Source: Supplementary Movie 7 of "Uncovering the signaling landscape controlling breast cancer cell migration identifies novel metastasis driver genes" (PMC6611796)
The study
The authors use imaging-based RNAi screens in two highly motile human triple-negative breast cancer cell lines, Hs578T and MDA-MB-231. They knock down signalling genes one at a time and measure how the cells migrate.

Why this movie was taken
It belongs to a set of live-cell migration recordings that follow up screen hits, with mock-transfected cells as the control in a separate movie. Here Hs578T cells stably expressing GFP were transfected with a pool of four siRNAs against ITGB1 (integrin beta 1). About 65 h later they were reseeded on fibronectin-coated glass. The single greyscale panel should be the GFP channel, in which GFP marks the cells; it does not report ITGB1. Widefield microscope, 20x objective, 2x2 stitched field; one frame every 12 min, played at 10 frames per second. The file has 63 frames; the stated imaging period is 12 h. No clock or scale bar is visible in the first and last frames.

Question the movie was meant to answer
How do individual Hs578T cells move, and what does their shape do over time, after ITGB1 siRNA treatment?

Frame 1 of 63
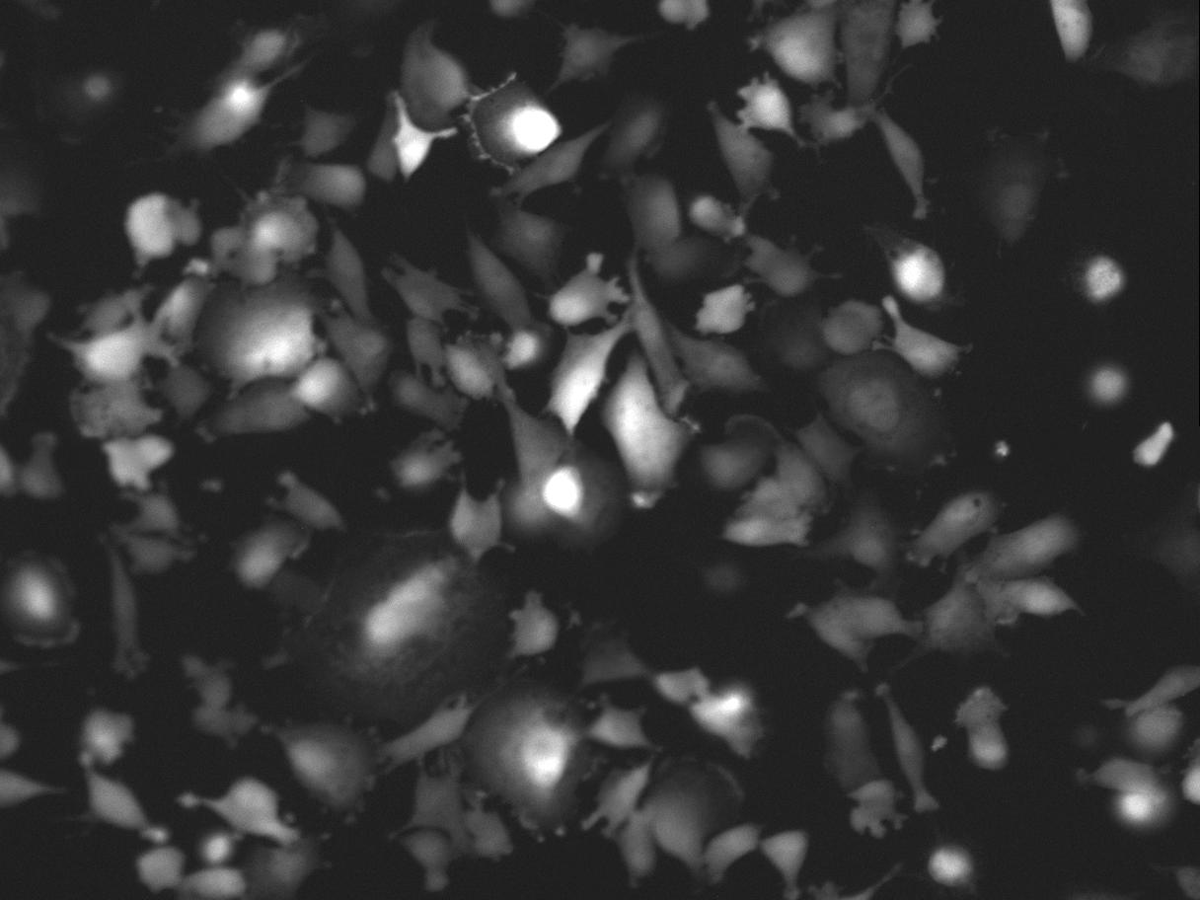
These are Hs578T cells, mesenchymal breast cancer cells that normally crawl by pushing out actin-rich protrusions, gripping the matrix through integrins, pulling with actomyosin and releasing the rear. Integrin beta 1 pairs with alpha subunits, notably alpha 5, to form fibronectin receptors that link the matrix through talin and other adaptors to actin. The ITGB1 siRNA should have lowered this subunit by now, so the film probes how cells hold their shape and move with less of it. Other work shows that alpha-v integrins paired with beta 3 or beta 5 also bind fibronectin, so some grip may remain.

Most cells are attached and at least partly spread, so adhesion has not been abolished. Many are compact spindles or polygons with short, spiky or knobbly edges and few broad lamellae, which could reflect weak adhesion, though a single frame without the control cannot show that. A few round, intense cells are probably loosely attached, dividing or dying. Several giant cells have spread into a thin skirt around a thick centre; they may be polyploid, but GFP does not show their nuclei. GFP fills the cells, so its intensity follows expression and thickness, not ITGB1 level. Movement cannot yet be judged.

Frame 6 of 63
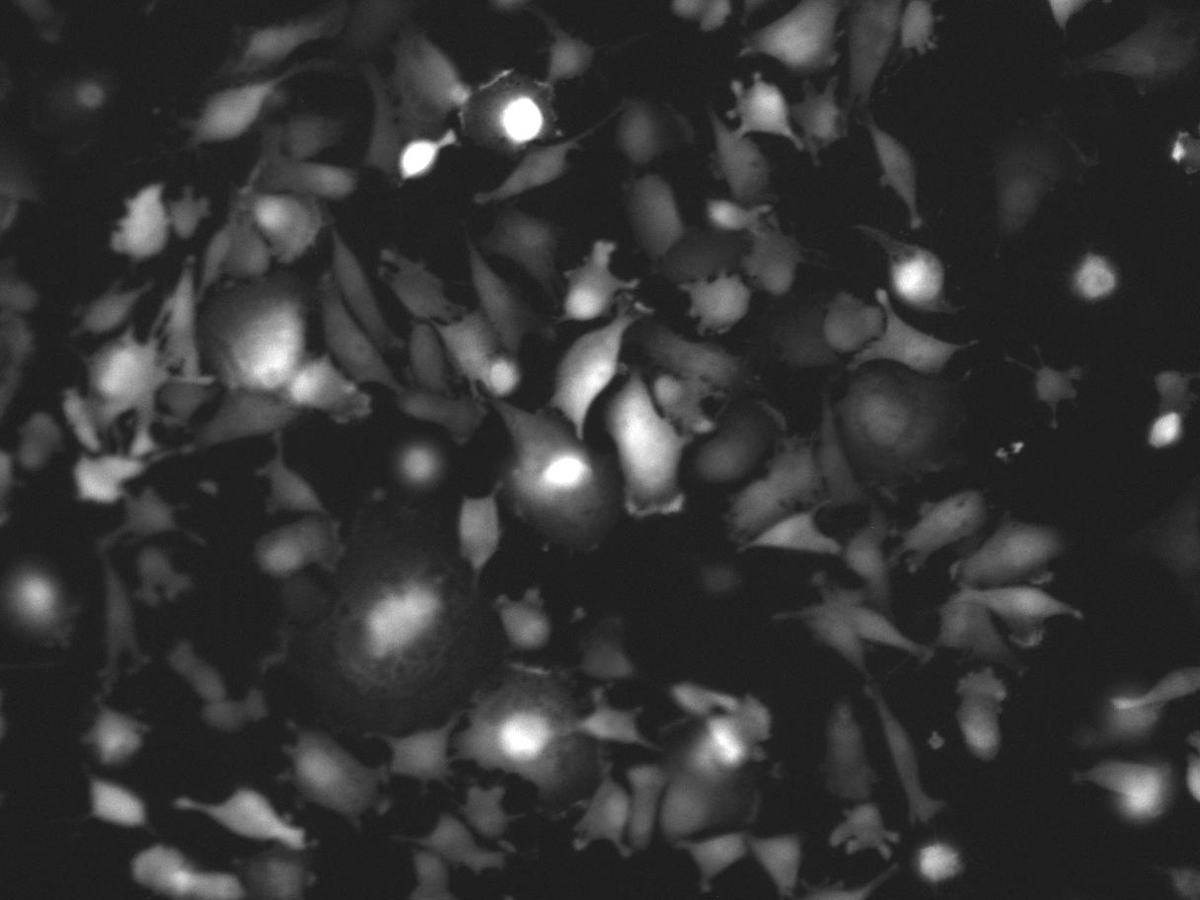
Over about an hour, these cells remodel their edges vigorously, but many shift by less than their own length, so protrusion is active while net travel is modest. One bright cell near the centre widens its lower end into a ruffled front, showing that it can still build a broad protrusion, probably through Arp2/3-driven actin branching on residual beta 1 or alpha-v adhesions. The giant cells redraw their thin skirts around centres that move little.

A round cell near the sparse right edge elongates, pinches and separates into two spiky bodies that move apart, most simply a division with daughters re-attaching. That makes mitosis the better reading for at least one of the round cells noted at the start. A spiky cell above the largest giant cell rounds within about 24 min and stays round, so it may be entering mitosis, though detachment is possible. Beside the bright giant cell near the top, a triangular cell abruptly contracts into a compact body with a short tail; contractility overcoming weak grip could explain this.

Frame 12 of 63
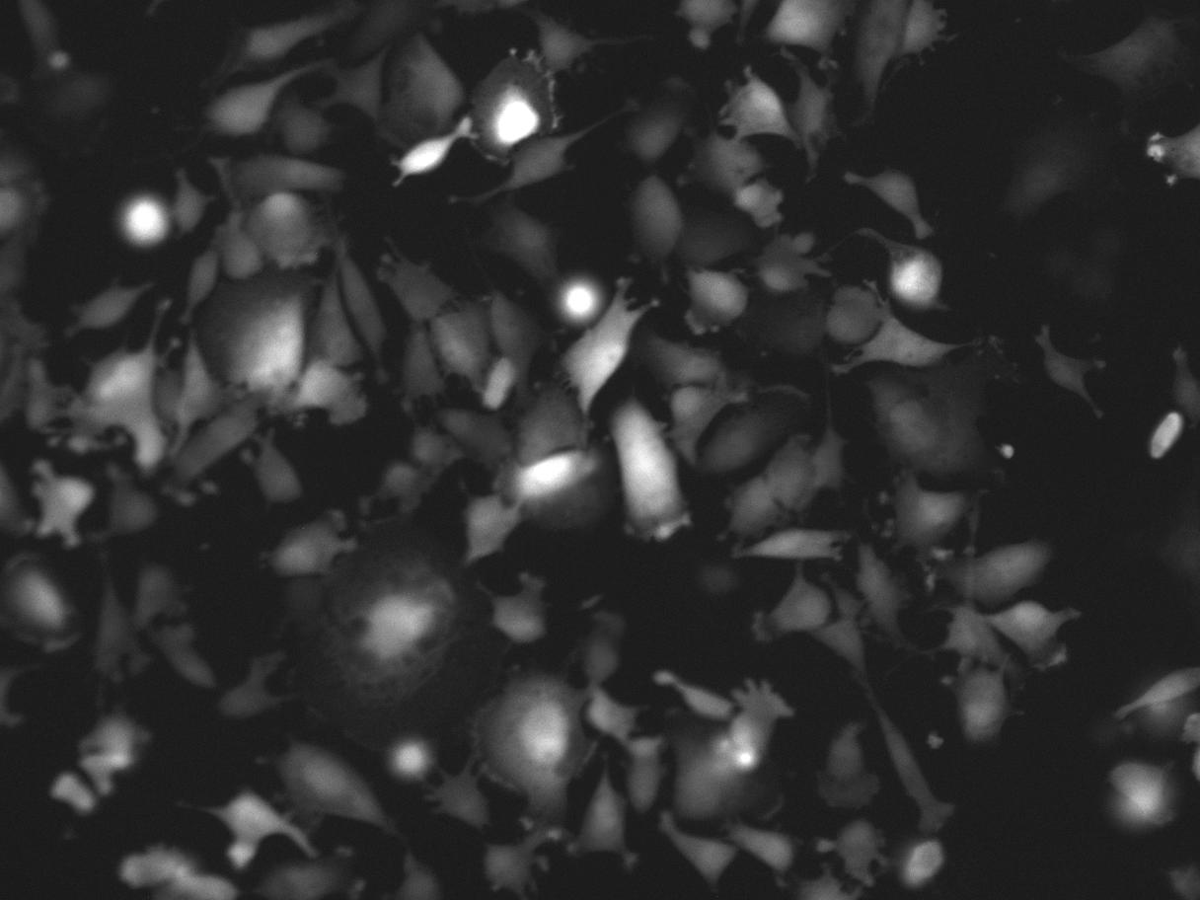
Several cells are now passing through mitosis, so the integrin knockdown has not stopped cells from rounding, splitting and regaining attachment. The cell that rounded above the largest giant cell splits into two bodies within 12 min, and these flatten over the following hour, which settles that it was in mitosis. Near the lower left, a polygonal cell rounds, separates into two about 36 min later and begins to respread. Three others have rounded: one near the centre stays round for about 50 min, and two more follow late in the interval. They are probably mitotic, but none has divided yet.

Between divisions, the cells keep reshaping with limited travel. The club-shaped cell repeatedly rebuilds its ruffled front while its rear follows a short way, so it does couple protrusion to retraction. The cell that contracted beside the upper giant re-extends into a spindle, showing that its collapse was reversible, probably because some adhesions held or re-formed. Without the control, I cannot assign the slow travel to ITGB1 loss.

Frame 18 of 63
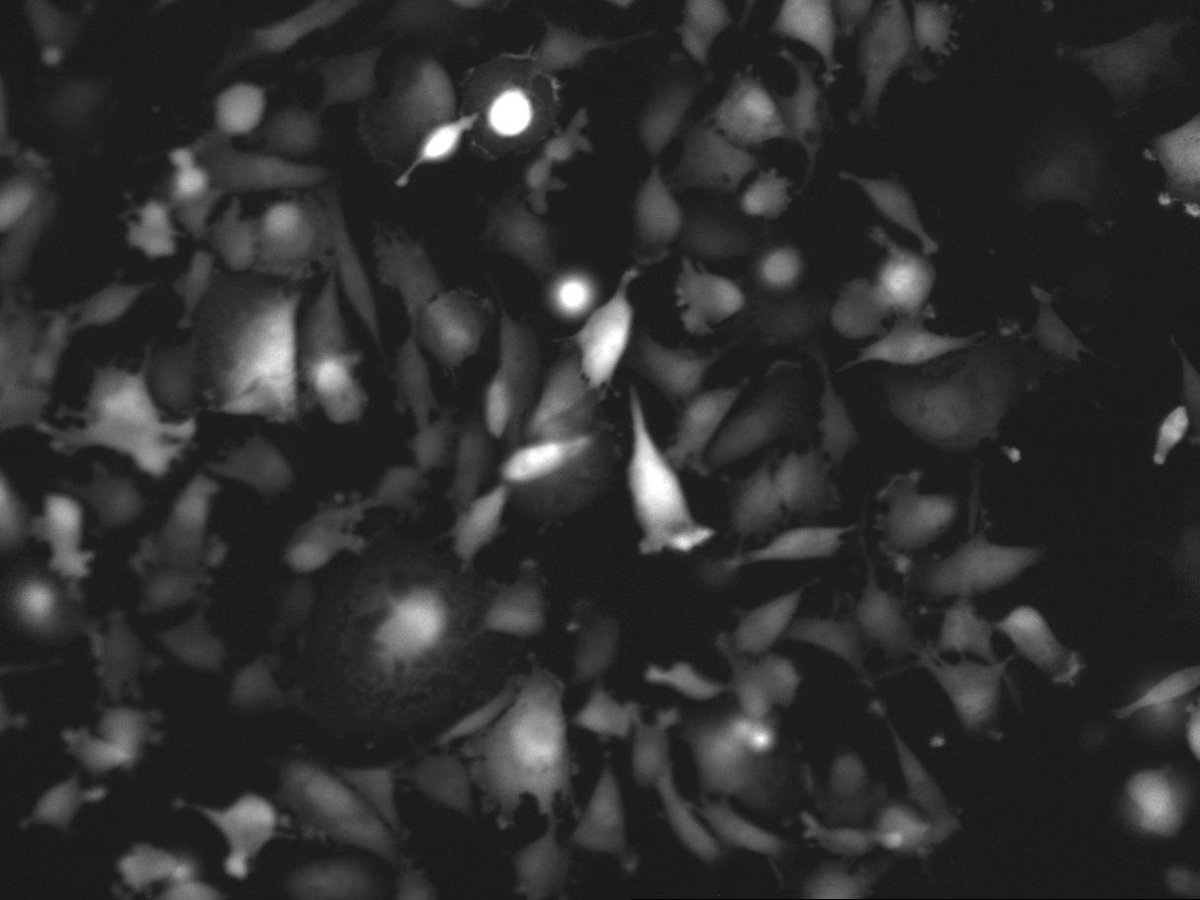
Cell division continues in these integrin-depleted cells. The two cells that rounded late before this interval were mitotic: the one beside the bright upper-left giant neighbour elongates, then splits into two spiky daughters that move apart, and the one below the largest giant cell splits earlier, its daughters soon flattening. A third, next to the bright giant near the top, rounds and divides within about 36 min. The round cell near the centre is still undivided after about two hours, so it may be delayed in mitosis or poorly attached. Two more cells have newly rounded.

The club-shaped cell now polarises: its ruffled front creeps forward while its rear narrows into a long taper whose tip barely moves. Probably actomyosin is squeezing the rear against adhesions that still hold, so some grip remains and rear release may limit its travel. Elsewhere, a fan-shaped cell beside the large left-hand giant contracts into a knob, and the giant below centre pulls in its skirt, leaving spiky margins that are probably retraction fibres.

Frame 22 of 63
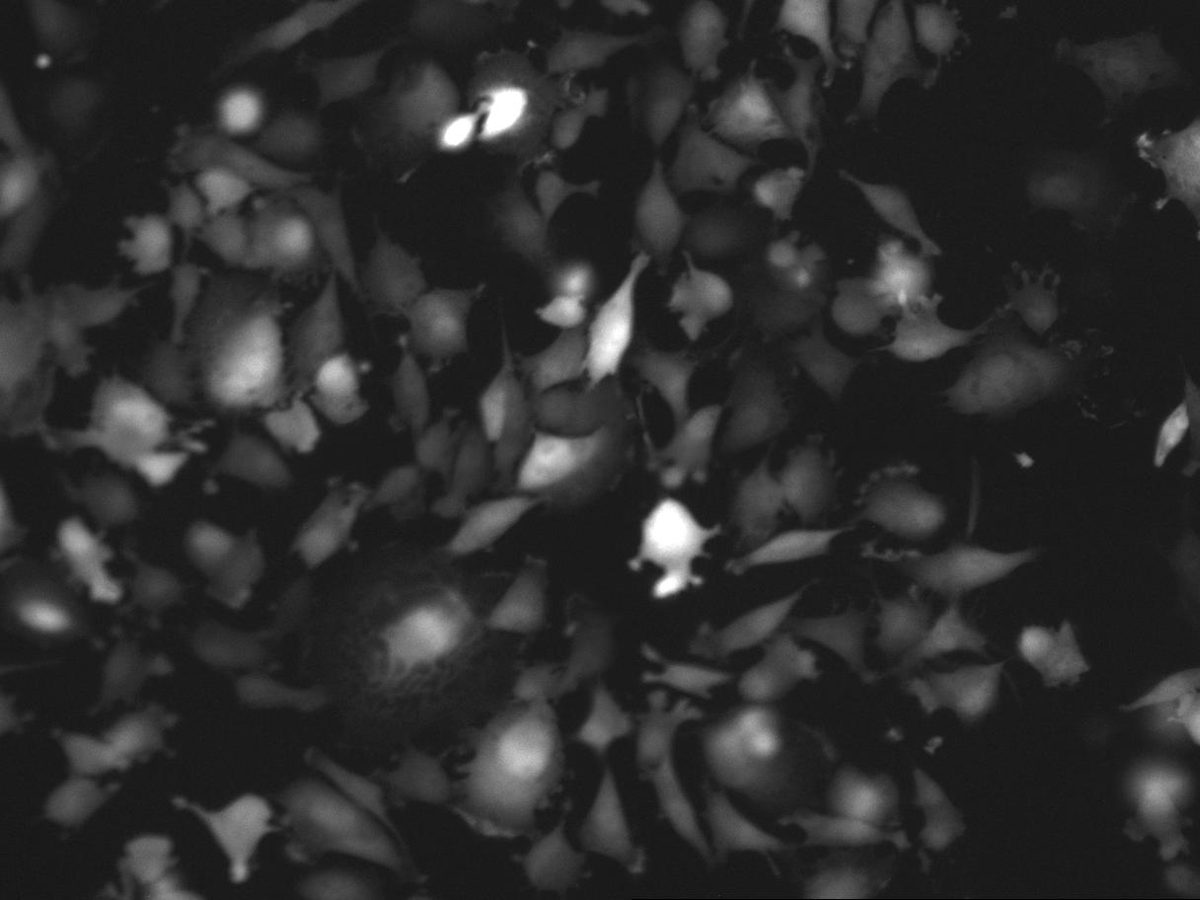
The club-shaped cell frees its rear, and this gives it the fastest step so far. Over about 24-36 min its long taper shortens into the body, leaving a thin strand where the tail had been. Its body moves forward by about two thirds of its length in 48 min, several times faster than before, and its leading edge advances too. This supports the idea that rear adhesions were limiting its travel. The broad ruffled front gives way to knobbly, spiky projections, probably because released tension rounds up the body before new adhesions can hold a wide sheet.

Both round cells near the centre, including the one I had thought might be delayed or poorly attached, now divide. That brighter one splits into two touching bodies midway through the interval, after more than two hours as a ball, and its lower daughter begins flattening within about 24 min. A third round cell, at the upper left, remains undivided.

A small polygonal cell slips out from the lower margin of the large left-hand giant, which it had overlapped, and moves about one body length in 48 min. Some cells therefore still travel despite the ITGB1 siRNA.

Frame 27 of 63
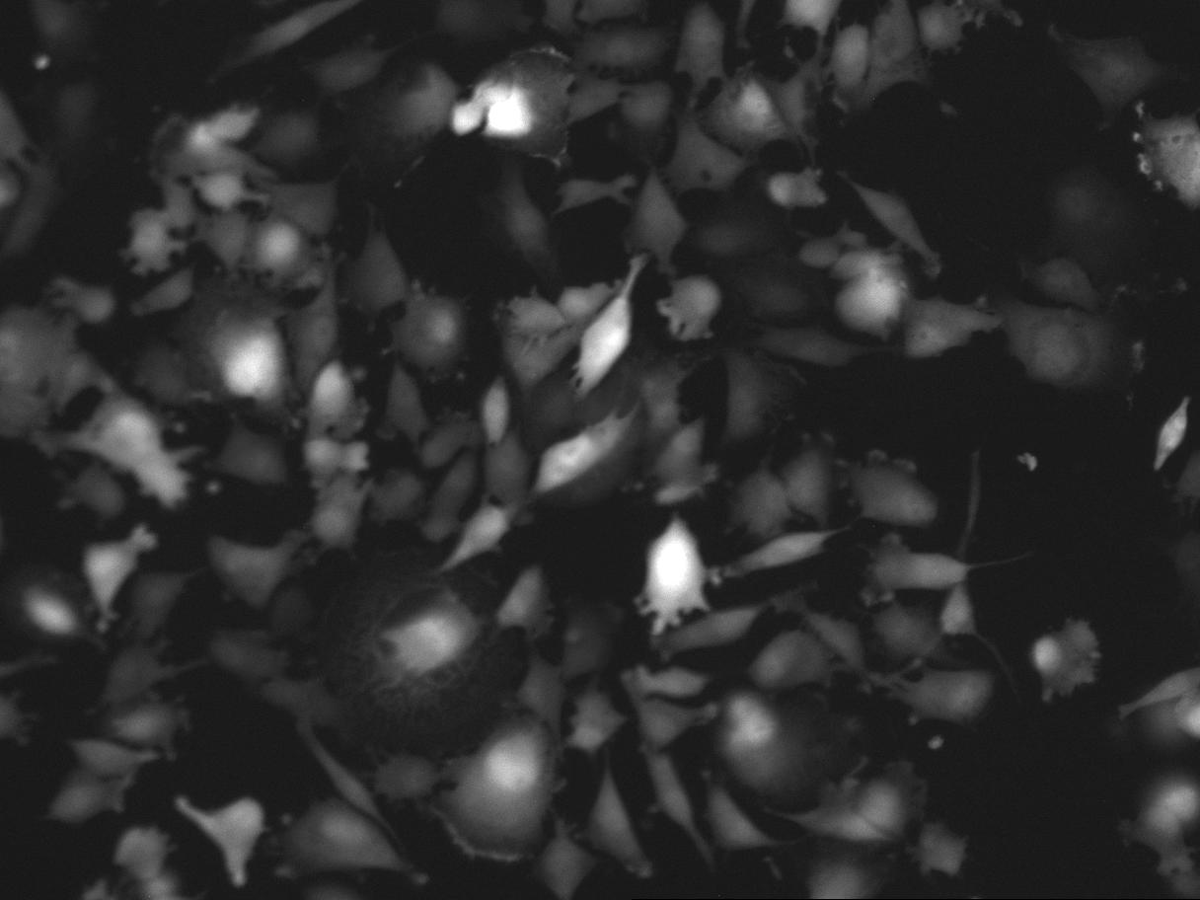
Contractile movement and weakly held fronts continue. The club-shaped cell narrows, pushes knobbed fingers from the same leading end, then draws its rear to a point, advancing about a third of its length in an hour, so it kept its polarity through rear release. The fingers keep changing instead of merging into a broad sheet, probably because few adhesions mature beneath them. Right of centre, another cell shows the same coupling: its body moves toward its knobby front while its tail stretches into a thin thread, so some rear grip persists. The small polygonal cell that emerged from under the left-hand giant keeps travelling and comes to rest against a bright neighbour, roughly another body length on.

The giant near the top expands its skirt behind a ruffled rim, and the one below centre also re-extends its margin. Both bright daughters near the centre flatten. The upper-left round cell elongates into a blebbing chain and within about 12 min is two touching bodies, so it has divided. In contrast, a skirted cell at the left edge stays spread around its thick centre, which changes outline as the thin margin ruffles; it is not dividing.

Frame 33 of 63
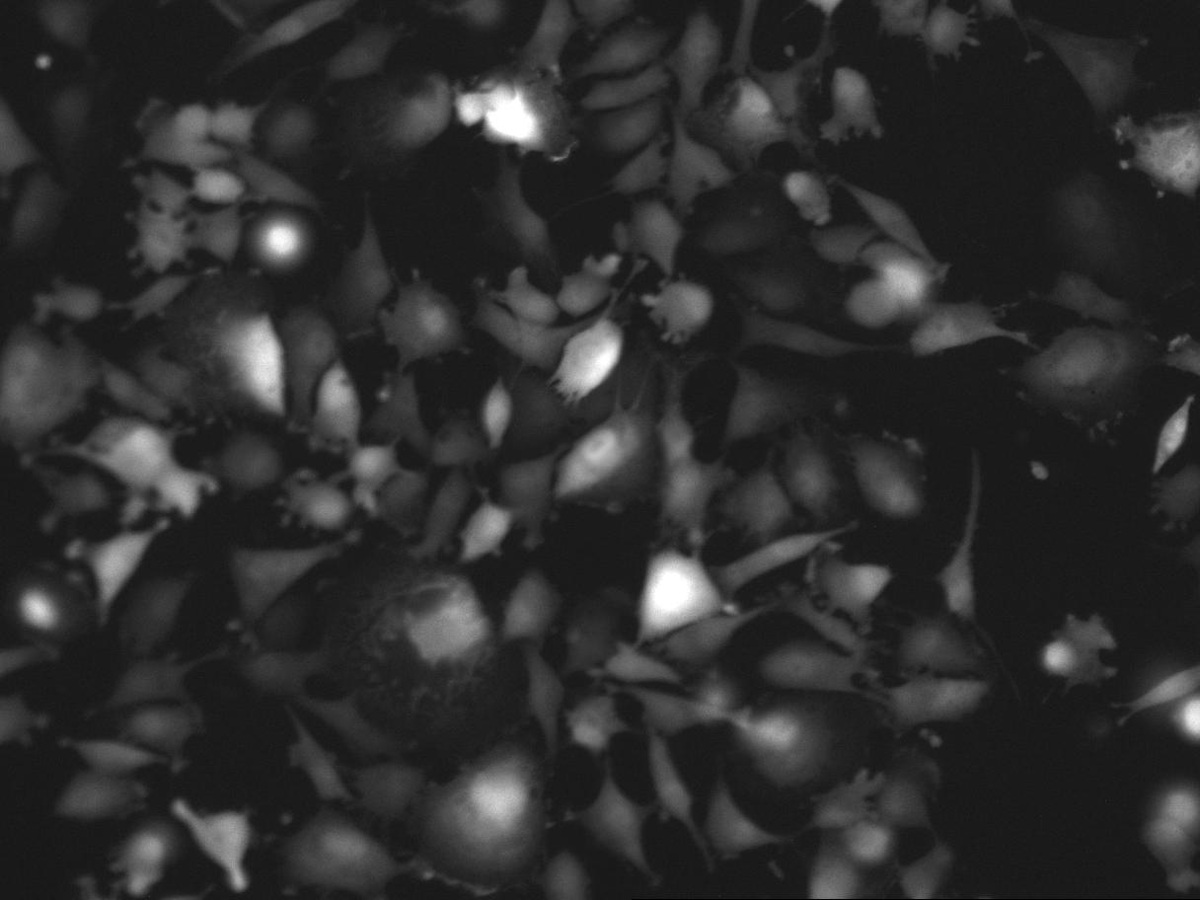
Rear retraction now outpaces front advance, so these cells shorten or widen without gaining much ground. The bright spindle near the centre shows it best: its long rear taper snaps into the body within about 12–24 min, leaving a thin strand, while its spiky front hardly moves. Actomyosin probably broke the last rear grip before new front adhesions could bear load. The cell right of centre does better, drawing in its thread-like tail more gradually and shifting by at least half its length behind a knobby front.

The club-shaped cell slows. Its rear draws up more than twice as far as its front advances, and its centre gains only about a quarter of a body length in 72 min. It loses its fingers and broadens into a triangle with a nearly straight base against the cells ahead. That suggests contact suppressed protrusion, though it could be simply blocked or pulled into shape by corner attachments.

The giant near the top pulls back the skirt it had just expanded, so that spreading was not stable. An upper-left cell with a broad skirt becomes compact, round and intense from about midway onward, probably entering mitosis, but it has not divided.

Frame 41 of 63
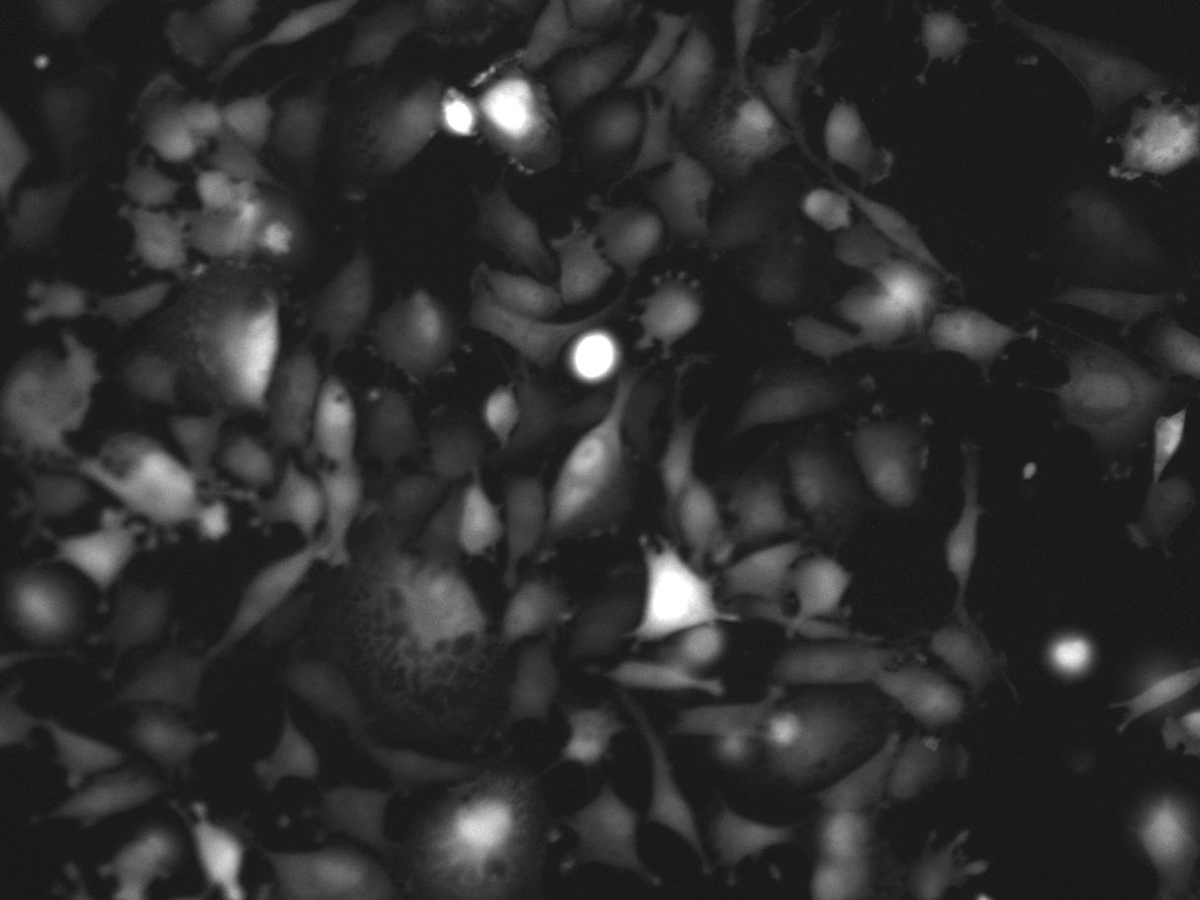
Mitotic rounding probably accounts for the largest shape changes now. The bright spindle near the centre re-extends a tapered tail, draws it back in, then becomes a smooth ball within about 12 min and stays round. That looks like mitotic entry, when cells dismantle most adhesions and stiffen their cortex, so its earlier tail retraction may have been partly preparation for division rather than a failed migratory step. In the sparse right-hand area, a spiky cell also pulls in its projections and rounds, but it could be detaching.

The upper-left round cell, round until late in the interval, broadens and breaks into irregular lobes within about 36 min. Division with blebbing daughters is likely, though crowding means I cannot exclude death.

The club-shaped cell remains a triangle and hardly travels. Its sides now curve inward between sharp corners, which favours tension against a few corner adhesions over simple blocking. An oval cell above it draws out a long taper while its opposite end stays nearly put, so elongation still occurs without much displacement.

